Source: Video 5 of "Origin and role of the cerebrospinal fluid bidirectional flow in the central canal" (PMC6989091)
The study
The authors inject fluorescent particles into the brain ventricles of living zebrafish embryos about 30 h after fertilisation, film them in the central canal of the spinal cord, and combine this with modelling to ask what drives the fluid and what it transports.

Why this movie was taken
It tests a piece of canal cut off from the rest. After dye and bead injection, strong continuous green light (565 nm, about 5 min per side) was applied to the left and then the right of the displayed region, to block the canal at both ends and isolate about 200 µm. Bright spots are 20 nm fluorescent beads in the canal fluid; Texas Red dextran was co-injected. By the general protocol the embryo is paralysed with alpha-bungarotoxin. Single-panel side view, spinning disk, acquired at 10 Hz; printed clock 0.0 to 29.8 s; scale bar 15 µm. Orientation is not stated for this video; in Video 1 rostral is left and ventral is down. The black corners probably come from image rotation.

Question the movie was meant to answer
Do beads in the isolated segment move, and if so, in what way at different positions along and across the canal?

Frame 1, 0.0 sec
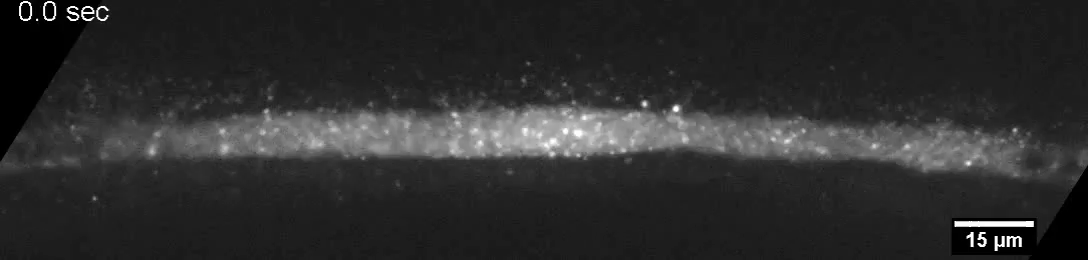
The central canal is the fluid-filled lumen of the spinal cord, lined by ependymal cells and by neurons that contact the cerebrospinal fluid (CSF). In other work on embryos of this age, motile cilia are most active on the ventral, floor-plate side, where they tilt and beat tailward. They push ventral CSF caudally, while fluid returns rostrally along the dorsal side. The Reissner fiber also runs through this lumen. With the muscles paralysed, body contractions should add little. The experiment asks whether a segment sealed at both ends can still move its own fluid. Flow driven by a pressure difference along the canal should stop, whereas local cilia should keep fluid circulating and force it to turn around at the ends.

At the start, the lumen is open and well loaded: beads fill a continuous channel about 8 µm wide along most of roughly 190 µm, with the brightest group mid-segment. Signal fades toward both ends, as expected near the blocks, although focus or bleaching could also dim it. The ventral border (if ventral is down, as in Video 1) is sharp; beyond the opposite, dorsal border, scattered spots are probably beads that left the lumen or stuck among cells. A single frame cannot yet reveal motion.

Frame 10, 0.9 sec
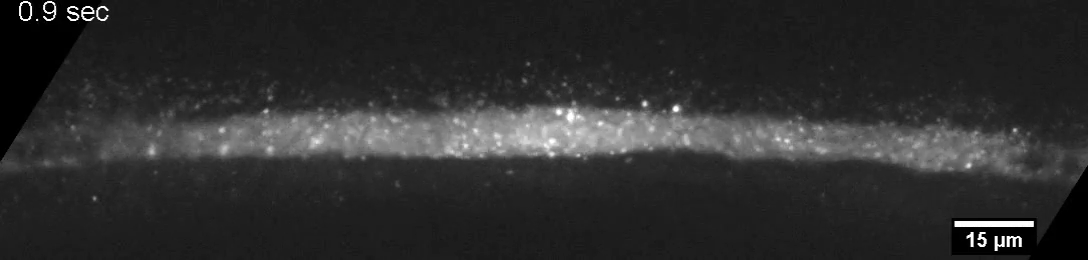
Fluid inside the isolated segment is still moving, so sealing the canal has not left it stagnant. Mid-segment, what appears to be the brightest bead group (probably aggregates) crosses from mid-lumen to the dorsal wall. It covers about 3 µm in 0.9 s, fastest in the first 0.2 s, then slows as it nears the wall, with only 1-2 µm of net displacement along the canal. Beads at the ventral border and the bright ones beyond the dorsal border hold still, so the tissue is not shifting, and this supports the earlier guess that those dorsal spots are stuck.

Shared, mostly one-way movement across the canal suits a local whorl, where cilia lift fluid off the ventral side, better than a pressure-driven stream. Thermal motion alone could still carry a small particle this far, so one group is not proof. Elsewhere the smaller beads reshuffle too quickly to follow individually. As a group, those in the dorsal half drift weakly headward (if oriented as in Video 1), about 0.4 µm/s averaged along the segment, while no matching ventral drift can be resolved in so short a time.

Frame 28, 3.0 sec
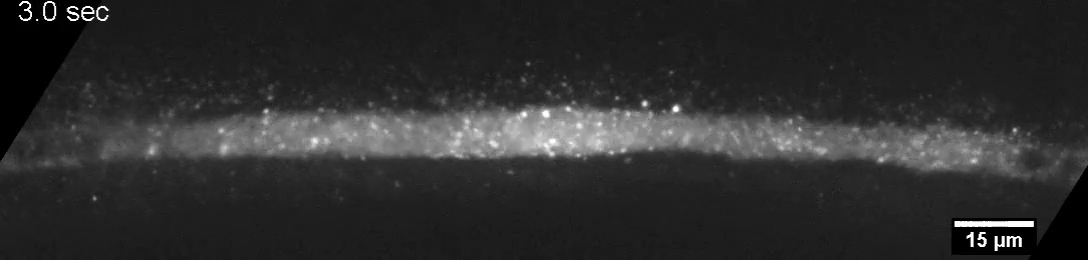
Fluid beneath the dorsal wall is now clearly travelling along the isolated canal, toward the head if the orientation matches Video 1. Two bright beads or aggregates mid-segment show this. The brightest rises about 1 µm to the dorsal wall by 1.6 s, then turns along it and speeds up from roughly 1.5 to 3 µm/s, sinking slightly by 3.0 s. Its neighbour keeps the same heading throughout, covering about 6 µm in 2.1 s.

The smaller beads agree. In a stretch about 10-20 µm tailward of the fixed ventral cluster, dorsal beads stream headward fastest, in repeated runs near 8 µm/s. In another stretch, 22-45 µm headward of the cluster, they drift headward at about 2 µm/s, while ventral beads below them drift tailward at a similar rate. Shared travel by many particles makes thermal motion an unlikely explanation. With both ends probably blocked, opposite dorsal and ventral streams fit local recirculation driven by ventral cilia. The ventral cluster stays put, probably stuck, and a third bright spot at the dorsal wall barely moves after 1.9 s, as expected if wall drag or adhesion holds it.

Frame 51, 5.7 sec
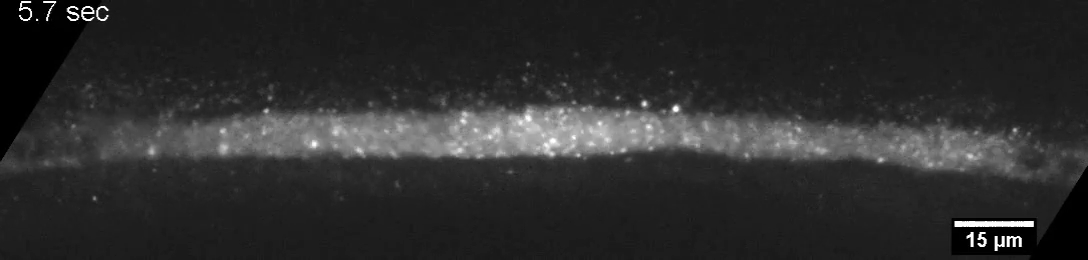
Dorsal fluid keeps moving the same way along the isolated segment, headward if oriented as in Video 1. The brightest particle advances about 2 µm by 3.9 s, nearly stalls until 4.7 s, then resumes more slowly and sinks about 0.5 µm from the dorsal wall by 5.7 s. It averages about 1.2 µm/s. Dorsal beads in the faster stretch 10-20 µm tailward of the fixed ventral cluster keep streaming headward meanwhile, so the pause is probably local: wall drag, brief adhesion or thermal motion could each explain it.

A single 20 nm bead in water should diffuse several micrometres in half a second, which probably explains why most spots cannot be followed. This slower, steadier particle is therefore probably a larger aggregate and a better flow tracer. Ventrally, one aggregate runs about 1.7 µm tailward between 4.4 and 4.9 s as it sinks to the wall, and beads along the ventral side 22-45 µm headward of the cluster drift tailward together at about 1.4 µm/s. The opposing limb is thus present along with the dorsal one. The ventral cluster remains fixed, as do the spots beyond the dorsal wall, ruling out tissue drift.

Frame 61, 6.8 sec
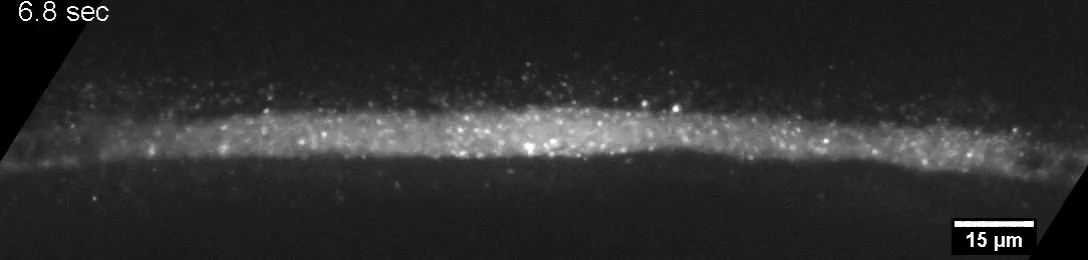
Fluid mid-segment carries aggregates from the dorsal stream to the opposing ventral one, so the isolated segment recirculates. The bright particle leaves the dorsal layer, sinking about 2 µm while drifting 1 µm headward by 6.2 s. It then seems to continue down to the ventral side by 6.5 s, although its identity is uncertain because another bright aggregate is already there. From 6.5 to 6.8 s, a large ventral aggregate travels about 2.4 µm tailward, near 8 µm/s, several times faster than this particle's own dorsal drift. A companion just ahead matches it until at least 6.6 s.

The adjacent ventral cluster and the spots beyond the dorsal wall stay fixed, so this is fluid motion. The speed alone does not single out the ventral side, because dorsal beads 10-20 µm tailward of the cluster run headward about as fast. The direction does fit: tailward below and headward above is the order expected if ventral cilia drive the flow, with the descent a turn in a local whorl.

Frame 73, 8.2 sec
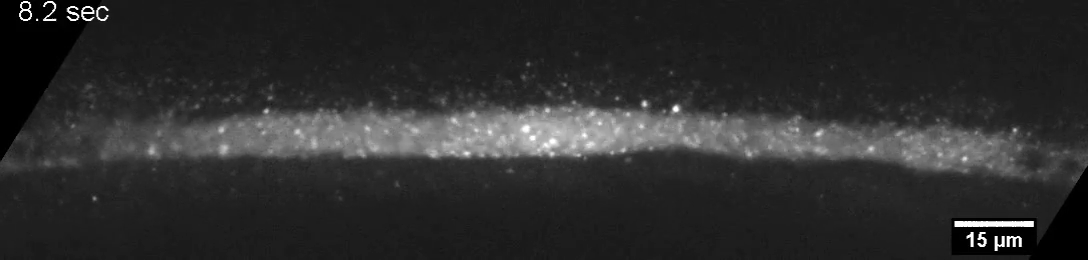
Fluid mid-segment appears to turn through most of a local whorl, joining the two opposing streams far from the blocked ends. The large ventral aggregate stops its fast tailward run and, by 7.1 s, has lifted about 1.5 µm. It seems to separate into two spots, or two overlapping aggregates come apart. One stays in place from about 7.3 s, perhaps caught on the wall or in a slow zone. The other climbs about 3 µm into the dorsal half by 7.8 s, then reverses, going about 3 µm headward by 8.2 s (near 8 µm/s) while sinking about 1 µm. Gaps between frames leave its identity probable, not certain.

The neighbouring ventral cluster and the spots beyond the dorsal wall stay fixed. Tailward, up, then headward is the order expected if ventral cilia drive the rotation. The turn so far inside the segment suggests uneven local beating, and extends the first note, which placed turnarounds at the ends. Such whorls would mix fluid between dorsal and ventral layers.

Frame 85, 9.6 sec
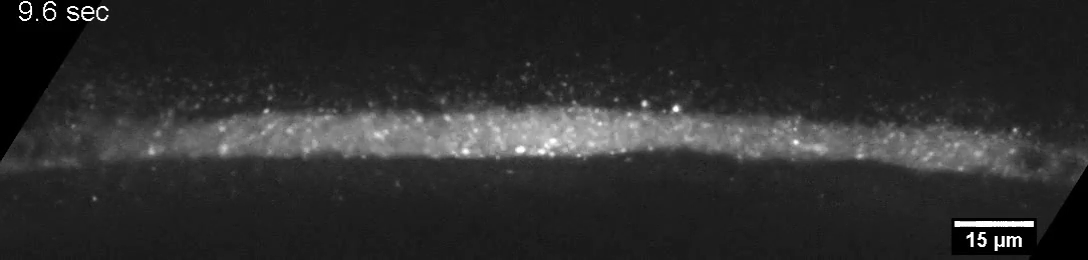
Mid-segment fluid probably completes its turn: after running headward, the brightest aggregate descends and starts back tailward. It covers about 3 µm headward through mid-lumen by 8.9 s, blurs or leaves focus near 9.2 s, and probably reappears at 9.4 s about 3 µm closer to the ventral wall. By 9.6 s it has moved about 0.6 µm tailward while still sinking. Together with the earlier rise, this suggests one circuit in roughly 3 s, all within a few micrometres of canal, as expected of a local whorl driven by ventral cilia.

The slower neighbour barely shifts until 8.9 s, then drops nearly 2 µm and about 1 µm tailward by 9.2 s, and settles beside the fixed ventral cluster. If it is the spot the last note thought might be caught, it was instead lingering in slow fluid, such as near the whorl's centre. Its later halt suggests wall drag or adhesion. Thermal motion could add to each step, but the repeated order favours flow.

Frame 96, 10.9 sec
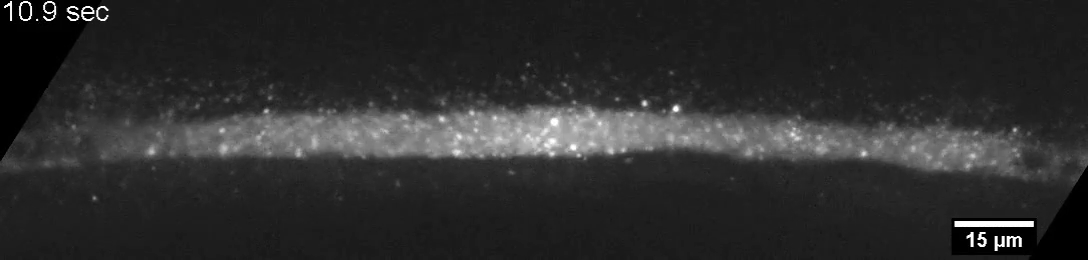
Mid-segment fluid appears to start a second lap of the whorl, about 3 s after the first. The bright aggregate runs about 2.4 µm tailward along the ventral side by 9.9 s, near 8 µm/s as in its earlier run, then overlaps the fixed ventral cluster until about 10.3 s. Two spots emerge. One climbs about 3 µm into the dorsal half between 10.4 and 10.9 s, edging slightly headward at the end. The other continues about 2 µm tailward while sinking about 1.4 µm toward the ventral wall.

The overlap hides which spot is which. The slower neighbour, which had settled by the cluster, is gone from that place by 10.4 s and is probably one of the two, so the earlier halt was a pause, not lasting adhesion. A repeated tailward-then-dorsal turn fits a persistent whorl driven by ventral cilia better than random motion. The diverging paths suggest that small differences in position within the flow, perhaps with thermal motion, decide which particles turn and which continue, which would favour mixing.

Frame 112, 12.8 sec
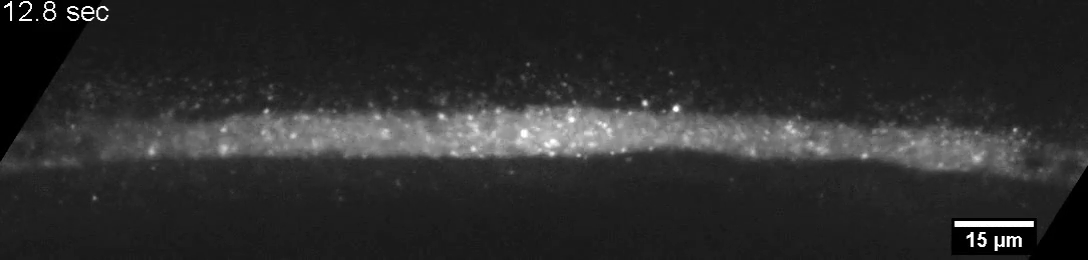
Mid-segment fluid carries the bright aggregate over the headward, then descending part of a second turn, though this lap is less regular than the first. It rises about 1 µm by 11.3 s, then heads headward while sinking, covering about 5.5 µm along the canal by 12.2 s at roughly 4 µm/s. It drops to just ventral of mid-lumen by 12.4 s, then lifts about 1.5 µm by 12.8 s instead of starting a tailward run. It probably never reached the fast ventral layer and now sits in slow fluid between the opposing streams, where thermal motion or fluctuating beating can shift it.

The other aggregate runs nearly 3 µm tailward by 11.3 s and is then lost. A similar spot, possibly the same one, appears in the dorsal half by 11.8 s and drifts about 2 µm headward by 12.8 s. If so, it also turned, only farther tailward, again favouring mixing. The fixed ventral cluster and extraluminal spots rule out tissue drift.

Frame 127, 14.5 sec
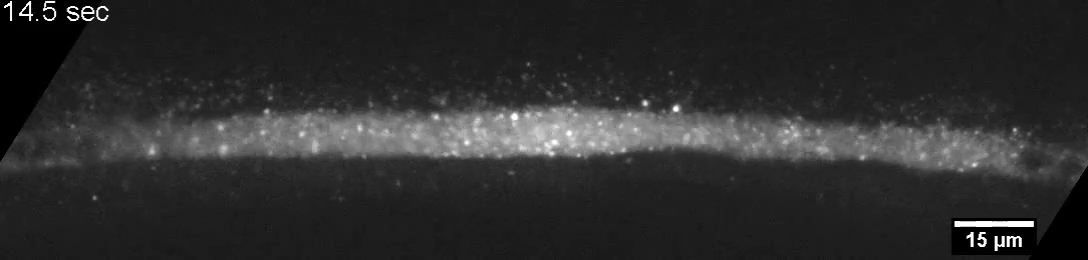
Mid-segment fluid still crosses the lumen, but one whorl does not explain both bright tracers. The small lift that the last note put down to slow fluid was the start of a real ascent. The bright aggregate climbs about 2.5 µm while moving 1.5 µm headward by 13.4 s, near 5 µm/s, then nearly stalls just below the dorsal wall until 14.5 s, again probably from wall drag or slow flow there.

The other aggregate, 9-10 µm tailward, does the reverse. It drifts nearly 2 µm headward while sinking until 13.9 s, then heads about 1 µm tailward as it sinks past mid-lumen. A third, about 10 µm tailward of the fixed ventral cluster, edges just over 1 µm tailward and sinks nearly 3 µm by 14.1 s. It lies at the head end of the stretch where dorsal beads run fast headward, just where a whorl with tailward ventral flow should sink.

A single such whorl between the first two should sink on the headward side and rise on the tailward side, opposite to what is seen, so they probably occupy neighbouring whorls; thermal motion could contribute. The dorsal streams farther headward and tailward keep their headward direction, so the wider pattern has not changed.

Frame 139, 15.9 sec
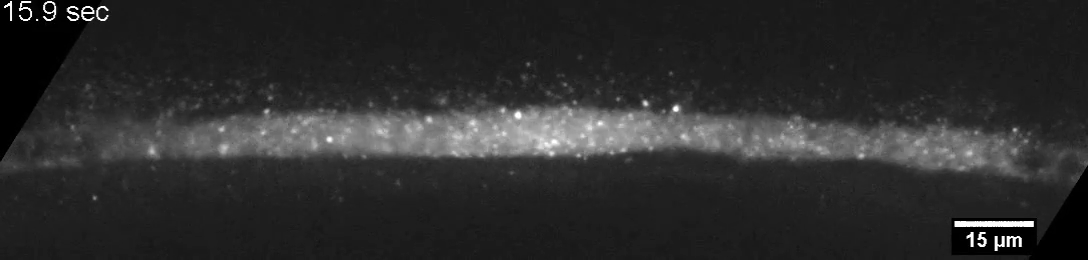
Fluid mid-segment takes an aggregate through the ventral, tailward part of a whorl and probably lifts it back to the dorsal side. The more tailward aggregate first sinks almost straight down from mid-lumen, about 0.9 µm by 14.8 s. It then turns tailward as it descends, covering about 1 µm along the canal by 15.0 s and nearly 3 µm more by 15.2 s, when it reaches the ventral wall. Its along-canal speed thus climbs from near zero to roughly 11 µm/s, above the 8 µm/s of earlier ventral runs, though thermal motion adds to so short a run. By 15.4 s it has slowed and gone about 1.4 µm farther. At 15.5 s a streak rises from near this place into the dorsal half, and a similar aggregate lies there, about 2 µm headward, until 15.9 s. The link is probable rather than certain, but tailward, up, then headward is again the order expected if ventral cilia drive the turn.

The brightest aggregate stays just below the dorsal wall, shifting only about 0.6 µm tailward, mostly between 15.2 and 15.5 s. Dorsal beads elsewhere still drift headward, so it is probably held by adhesion or near-wall drag. The ventral cluster remains fixed, ruling out tissue drift.

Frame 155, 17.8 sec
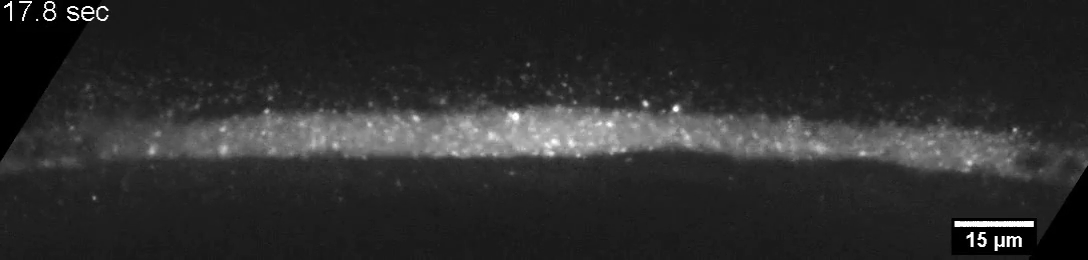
Mid-segment fluid keeps moving, but the dorsal half does not run headward everywhere. A spot in the dorsal half, about 7 µm tailward of the fixed ventral cluster and probably the aggregate that was just swept up there, moves against the return flow. It rises about 1 µm by 16.9 s, then sinks as much again, drifting about 3.5 µm tailward overall by 17.8 s (over 2 µm/s). A dimmer spot beside it stays in place, probably stuck to the wall.

It heads toward the place, 10-11 µm tailward of the cluster, where another aggregate sank near 14 s. Just beyond, dorsal beads still run fast headward, so fluid arriving from both sides must descend there. This fits a gap between neighbouring whorls that keeps its position, better than one continuous dorsal stream, though thermal motion could explain part of the slow track. A diffuse group just ventral of mid-lumen, headward of the cluster, breaks up after 16.7 s and gives no reliable heading.

The brightest aggregate shifts only about 0.5 µm headward, now over 4 s beneath the dorsal wall, which strengthens the case for adhesion or near-wall drag. The ventral cluster stays fixed.

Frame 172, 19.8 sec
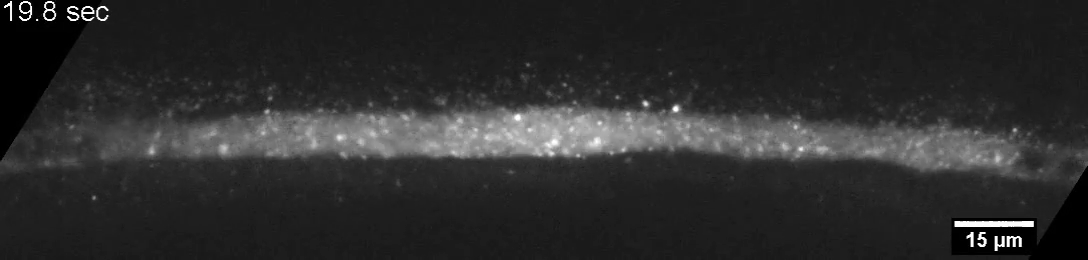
Mid-segment fluid turns in a local whorl, in the order expected from ventral cilia pushing tailward. A bright aggregate, probably the one near the ventral side at 18.1 s, moves about 3 µm tailward while rising 2 µm by 18.5 s, roughly 15 µm tailward of the fixed ventral cluster. It rises another 1.3 µm by 18.7 s, then runs 4.5 µm headward through the dorsal half by 19.1 s, near 11 µm/s. A similar spot lies about 3.5 µm lower at 19.4 s and 2.5 µm farther headward, just ventral of mid-lumen, at 19.8 s. It is probably the same aggregate, sunk on the headward side, though the link is less secure than the headward run.

This loop lies in the stretch where small dorsal beads have been running fast headward since the first seconds, and it sinks close to where two other aggregates went down near 14 and 18 s. The bright aggregate thus traces a whorl that was already there, so the pattern differs from place to place along the canal more than from moment to moment. The brightest aggregate shifts only about 0.5 µm beneath the dorsal wall; fast dorsal flow elsewhere strengthens the case that it is held there.

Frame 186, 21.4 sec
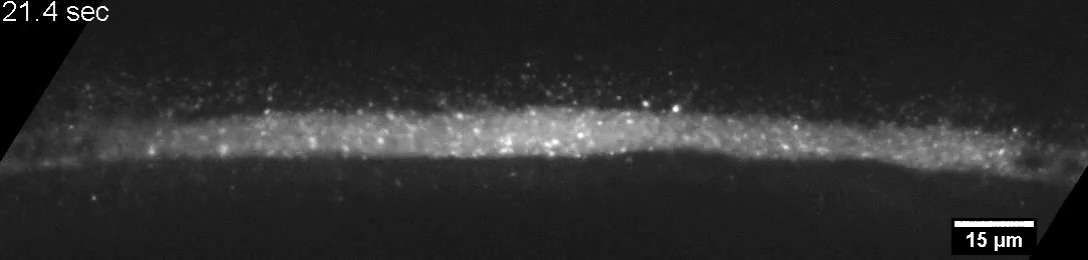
Mid-segment fluid is still turning, and it now carries the brightest aggregate again after more than 6 s beneath the dorsal wall. That aggregate sinks about 0.5 µm by 20.0 s, then nearly 3 µm and 1 µm headward by 20.4 s, and passes below mid-lumen by 20.6 s. It next rises about 1.5 µm by 20.8 s and lingers near mid-lumen until 21.2 s. By 21.4 s, only a diffuse group about 2 µm lower lies there, so its identity is uncertain. Its hold was therefore reversible: weak adhesion, slow near-wall fluid or both, rather than lasting attachment.

About 13 µm tailward, the other aggregate rises nearly 3 µm by 20.4 s while moving 2 µm headward, then sinks about 2 µm by 21.4 s, slowly creeping headward. This arc suits the upper part of a ciliary whorl, although thermal motion could contribute to its slow descent. The fixed ventral cluster between them rules out tissue drift.

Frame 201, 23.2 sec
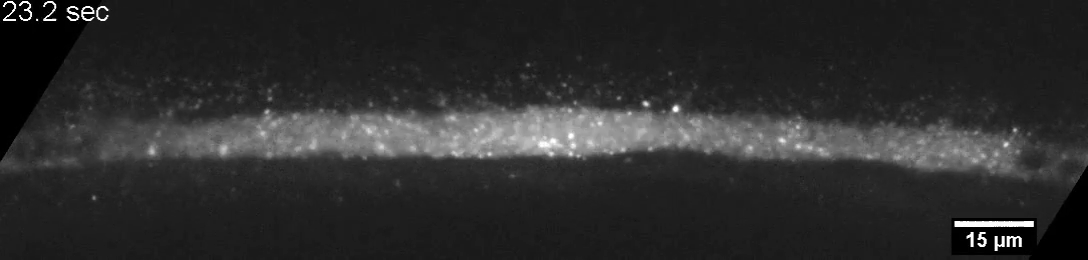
Fluid mid-segment again moves faster tailward close to the ventral side. The diffuse group doubted in the last note resolves into one bright aggregate, probably the one released from beneath the dorsal wall. It sinks more than 1 µm to the ventral wall by 22.2 s, edging only about 1 µm tailward. It then moves about 3.4 µm tailward while rising nearly 2 µm by 22.6 s, near 8 µm/s along the canal as in earlier ventral runs. It slows as it rises, reaching the fixed ventral cluster by 22.9 s and overlapping it at 23.2 s. If the identity holds, it has now passed from dorsal wall to ventral stream, so the whorl exchanges material across the canal.

The more tailward aggregate hovers just ventral of mid-lumen until 22.2 s. A diffuse spot about 3 µm tailward at 22.6 s, then a compact one about 2.7 µm headward and nearly 2 µm higher at 22.9 s, may be the same particle turning, but thermal motion or mistaken identity could also explain these steps.

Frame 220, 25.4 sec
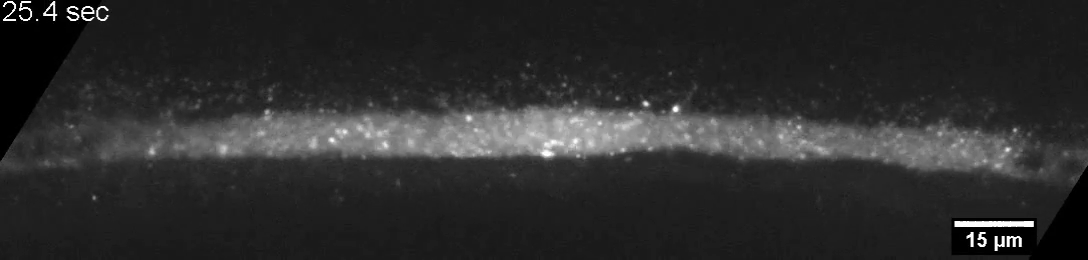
Fluid in the isolated segment still carries an aggregate back and forth across the lumen beside the fixed ventral cluster. The bright aggregate that had overlapped it, probably the one released from the dorsal wall, rises nearly 2 µm and as far tailward by 23.5 s. It then moves about 2.5 µm headward while rising again by 23.9 s, and sinks 3 µm by 24.3 s. That order would fit a small loop driven by ventral cilia, closed in about 1 s. Aggregates this bright also wander by more than 1 µm in a second, so thermal motion may shape much of it, including a second, mostly vertical ascent of about 2 µm and the drop to the ventral wall by 25.4 s.

About 4 µm tailward, another aggregate hovers just ventral of mid-lumen, as expected in slow fluid between streams. Roughly 15 µm headward, a spot below the dorsal wall creeps about 3 µm tailward (near 1.4 µm/s), against the expected return flow. Dorsal beads farther headward and farther tailward keep drifting headward at 2-3 µm/s, and ventral beads 22-45 µm headward of the cluster drift tailward, so this spot probably lies in a gap between whorls.

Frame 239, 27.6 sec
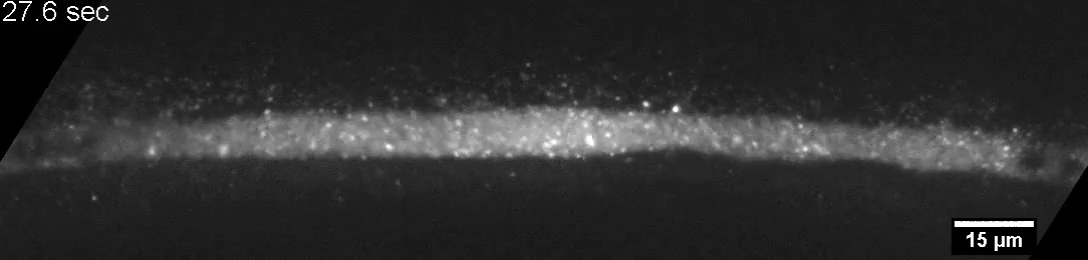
Fluid along the ventral side now carries two aggregates tailward together, the direction expected if cilia there drive the flow. The brighter one leaves the ventral wall, rising about 2 µm and moving 2 µm tailward past the fixed cluster by 26.1 s. It dips back toward the wall by 26.9 s, then runs about 4 µm farther tailward by 27.6 s (near 6 µm/s) while lifting 2 µm, still ventral of mid-lumen.

The hovering neighbour first creeps about 1.5 µm headward toward it, then sinks and turns tailward after 26.4 s, covering about 2.5 µm by 26.9 s and 1 µm more, rising, by 27.2 s. Its position is then uncertain. Two particles dipping and rising in succession suggest shared flow more than independent thermal motion, although thermal jitter could shape the details.

The net shift of about 8 µm shows that material can leave one tight loop and pass along the canal, probably into a neighbouring whorl. These two have not turned back, but the headward return is running above and beyond them: 10-20 µm tailward of the cluster, dorsal beads make repeated headward runs of several micrometres, clearest from 26 to 27.5 s.

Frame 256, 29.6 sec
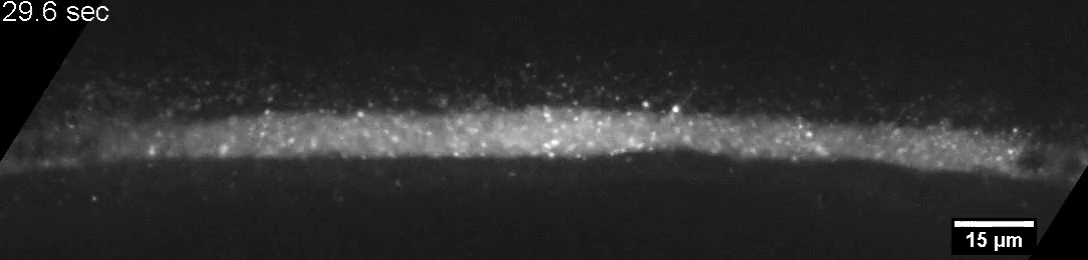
Fluid in the dorsal half now carries two neighbouring aggregates apart, as expected where rising flow divides between adjacent whorls. The brightest aggregate climbs about 3 µm from the ventral half by 27.9 s, extending the lift seen in the last note, and pauses dorsally until about 28.3 s. It then drifts tailward, sinking nearly 2 µm between 28.9 and 29.2 s, and may join a diffuse group near the ventral wall by 29.6 s. A second aggregate, beginning about 2 µm headward at the same height, travels the other way: it creeps headward until 28.9 s, then speeds up to about 5 µm/s as it nears the dorsal wall.

The tailward one sinks 10-11 µm tailward of the fixed ventral cluster, where aggregates also went down near 14, 18 and 19 s, while small dorsal beads just beyond still run headward toward the same place. Flow therefore seems to descend there throughout, at a boundary between whorls that stays put. The ventral cluster excludes tissue drift. Thermal motion could have started the separation, but accelerating headward travel suggests flow. Near its end, the movie still shows cross-canal exchange in the isolated segment, probably from local cilia rather than pressure along the canal.

